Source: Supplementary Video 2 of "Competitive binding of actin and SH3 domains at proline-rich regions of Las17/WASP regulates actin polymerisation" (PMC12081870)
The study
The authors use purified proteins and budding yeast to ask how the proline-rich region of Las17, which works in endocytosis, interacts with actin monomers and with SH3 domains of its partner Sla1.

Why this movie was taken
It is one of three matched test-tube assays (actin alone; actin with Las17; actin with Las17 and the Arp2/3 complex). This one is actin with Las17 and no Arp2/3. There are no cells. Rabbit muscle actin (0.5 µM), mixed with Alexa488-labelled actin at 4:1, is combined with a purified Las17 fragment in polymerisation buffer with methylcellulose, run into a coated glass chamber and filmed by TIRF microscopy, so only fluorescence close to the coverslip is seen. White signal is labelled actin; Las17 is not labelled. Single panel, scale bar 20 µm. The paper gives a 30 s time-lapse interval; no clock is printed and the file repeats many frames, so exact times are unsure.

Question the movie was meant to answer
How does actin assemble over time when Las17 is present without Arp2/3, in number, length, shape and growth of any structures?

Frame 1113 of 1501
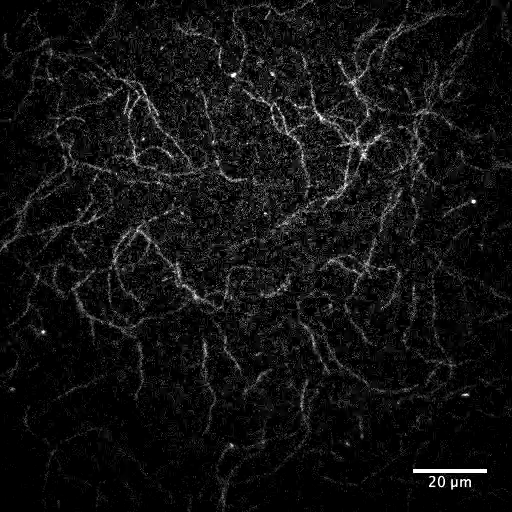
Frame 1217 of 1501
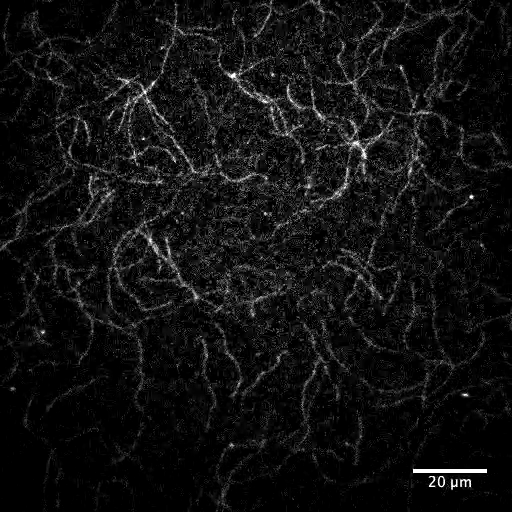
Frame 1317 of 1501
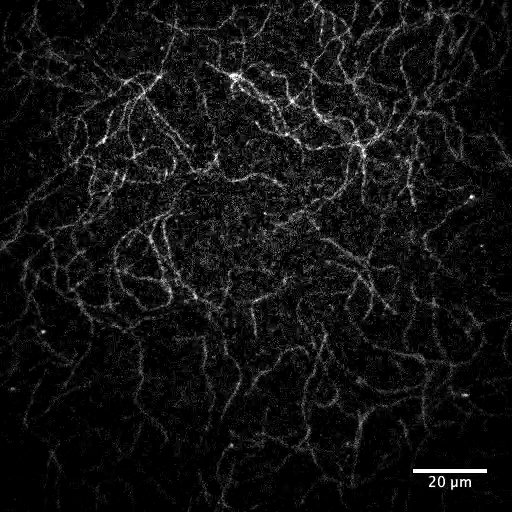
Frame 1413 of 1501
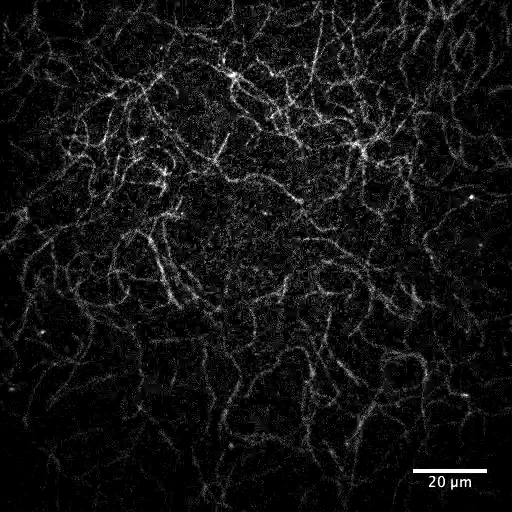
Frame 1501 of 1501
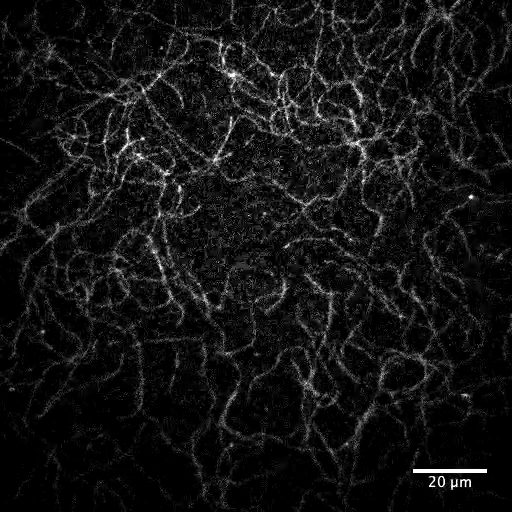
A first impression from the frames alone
A late-arriving compact spot becomes the hub of a growing filament bundle. Frames: no comparable spot is visible here at frame 1072. At 1113 a very bright compact spot sits at the upper end of a strand running down toward the bundle. From 1158 to 1501 it stays in place while more strands appear to radiate from it, including a second parallel strand by about 1286 and curved strands by 1372-1413. Most other spots stay inert. The notes describe the bundle and its bright node but not the node's sudden arrival as a spot. Inference: it may be an actin-Las17 cluster that captures or seeds filaments, a sticky aggregate, or a coiled filament end. Las17 is unlabelled, so its presence is unknown.

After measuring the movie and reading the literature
Bright particle lands on existing actin filament crossing
In one event, a bright spot containing labelled actin dropped onto a place where actin filaments already crossed, and the three new strands followed there all grew in from elsewhere rather than starting at the spot; whether the spot helped to hold them together is untested.

The first reader saw a bright spot arrive late and then act as the hub of a growing actin bundle. The arrival is real. That the spot made the hub is not supported. Two things cannot be tested here: whether it contains Las17, which is unlabelled, and whether it holds filaments, because they hardly move before or after.

The spot appears between sampled frames 1099 and 1102, with about a fourfold jump in local flux, and stays while a neighbouring spot holds still. Twelve frames earlier an equally bright spot shows for one sampled frame about 4.5 um away. A preformed particle touching down twice is the likely reading.

The landing site was already a junction. Filaments cross within 2-3 pixels of it by frames 772-802 and in later averages. The strand said to end at the spot had its tip about 4 um short at landing and arrived around frame 1162.

Direction of growth speaks against seeding. Of three conspicuous new strands followed in space-time plots, three of three grow toward the spot and none starts there. One was on its way by about frame 1070, before landing. Both fronts followed past the spot continue without a stall. Later thin strands were not followed.

One result goes against pure coincidence. Against 190 spot-free points on filaments, the site's gain in surrounding filament signal was matched by only 1, 7 and 11 at three ring sizes. Arm counts swing with settings: 23 of 42 matched points do as well at one, 1 of 36 at another. Because the site was chosen for becoming a hub, a high rank is partly expected, but I have lowered coincidence to about 70% and put passive capture at about 25%.

Controls are weak. In actin alone, 20 long-lived spots ended with 0-3 arms, in a sparser field. Star-like junctions without a spot form in actin alone and in this movie. In this movie 1 of 5 lasting arrivals sits in a hub. The Arp2/3 movie cannot be used because of branching.

The paper's Fig 6 and Supplementary Fig 4 use stills from before the landing and report growth rate and filament number only. The nearest opened work, PMC5753033, found that WAVE1-coated beads did not bind filaments while VASP beads did, so capture by a Las17 particle cannot be assumed. What remains is one ambiguous event of low interest.

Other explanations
1. Sticky particle or cluster that captures or clamps filaments already growing there (about 25%). For: unusual local gain (1, 7, 11 of 190); spot persists; strands stay close to it. Against: the crossing preceded it; U was on course before landing; A and B do not stall; spot-free stars exist. Holding untested.
2. Actin-Las17 cluster that seeds filaments (about 3%). For: Las17 fragments can nucleate actin (abstract). Against: 0 of 3 tracked strands starts at the spot. Untracked later strands are not excluded.
3. Coiled or overlapping filament ends (under 2%). Against: about fourfold flux jump between adjacent sampled frames and a matching spot 4.5 um away 12 frames earlier.
4. Glitch or splice (under 1%). Against: it lasts 400 frames with neighbours unchanged.

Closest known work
Nearest opened: PMC5753033 (passages): WASP-family proteins speed elongation and WH2 domains can tether barbed ends; in its control WAVE1(PWCA) beads did not bind filaments while VASP beads spawned attached ones. Same question; differs in defined beads and WAVE1. What is left as new is only one unlabelled particle at a crossing, with no mechanism.
PMC12081870 (opened): same assay, no hub.
PMC2443286 (opened): methylcellulose bundles F-actin from 0.2% w/v; Methods here suggest about 0.01-0.02%, so methylcellulose bundling is not supported; its actin was about 20x higher.
PMC5026357 (opened, passages): Las17 fragments nucleate without Arp2/3; no hub in those passages.
PMC3281059 (abstract only): N-WASP WCA-coated particles hold bundles, with Arp2/3 and capping protein.
PMC13351913 (abstract only): simulated F-actin asters, no landing particle.

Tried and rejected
My first report said the arm gain was ordinary (55% of 42 matched points). That held at one setting only; 12 settings and ring intensity showed the site usually above most controls, so the claim is withdrawn. Lateral wobble as a tethering test: uninformative. Arrival rate across movies (89 against 6): contrast not matched and later hits include filament parts, used only to show spots occur without Las17. Compact-spot detector: loses this spot after 1153 once filaments touch it and picks up filament pieces. First detector run returned nothing. Arp2/3 movie: branching confounds. Clock from Fig 6A (1 s per frame): dropped, Supplementary Fig 4 disagrees. Front A's approach is faster than its exit (0.076 against 0.060), which could be read as slowing; B does the reverse, so no consistent effect. Adjacent-frame noise is uncorrelated.

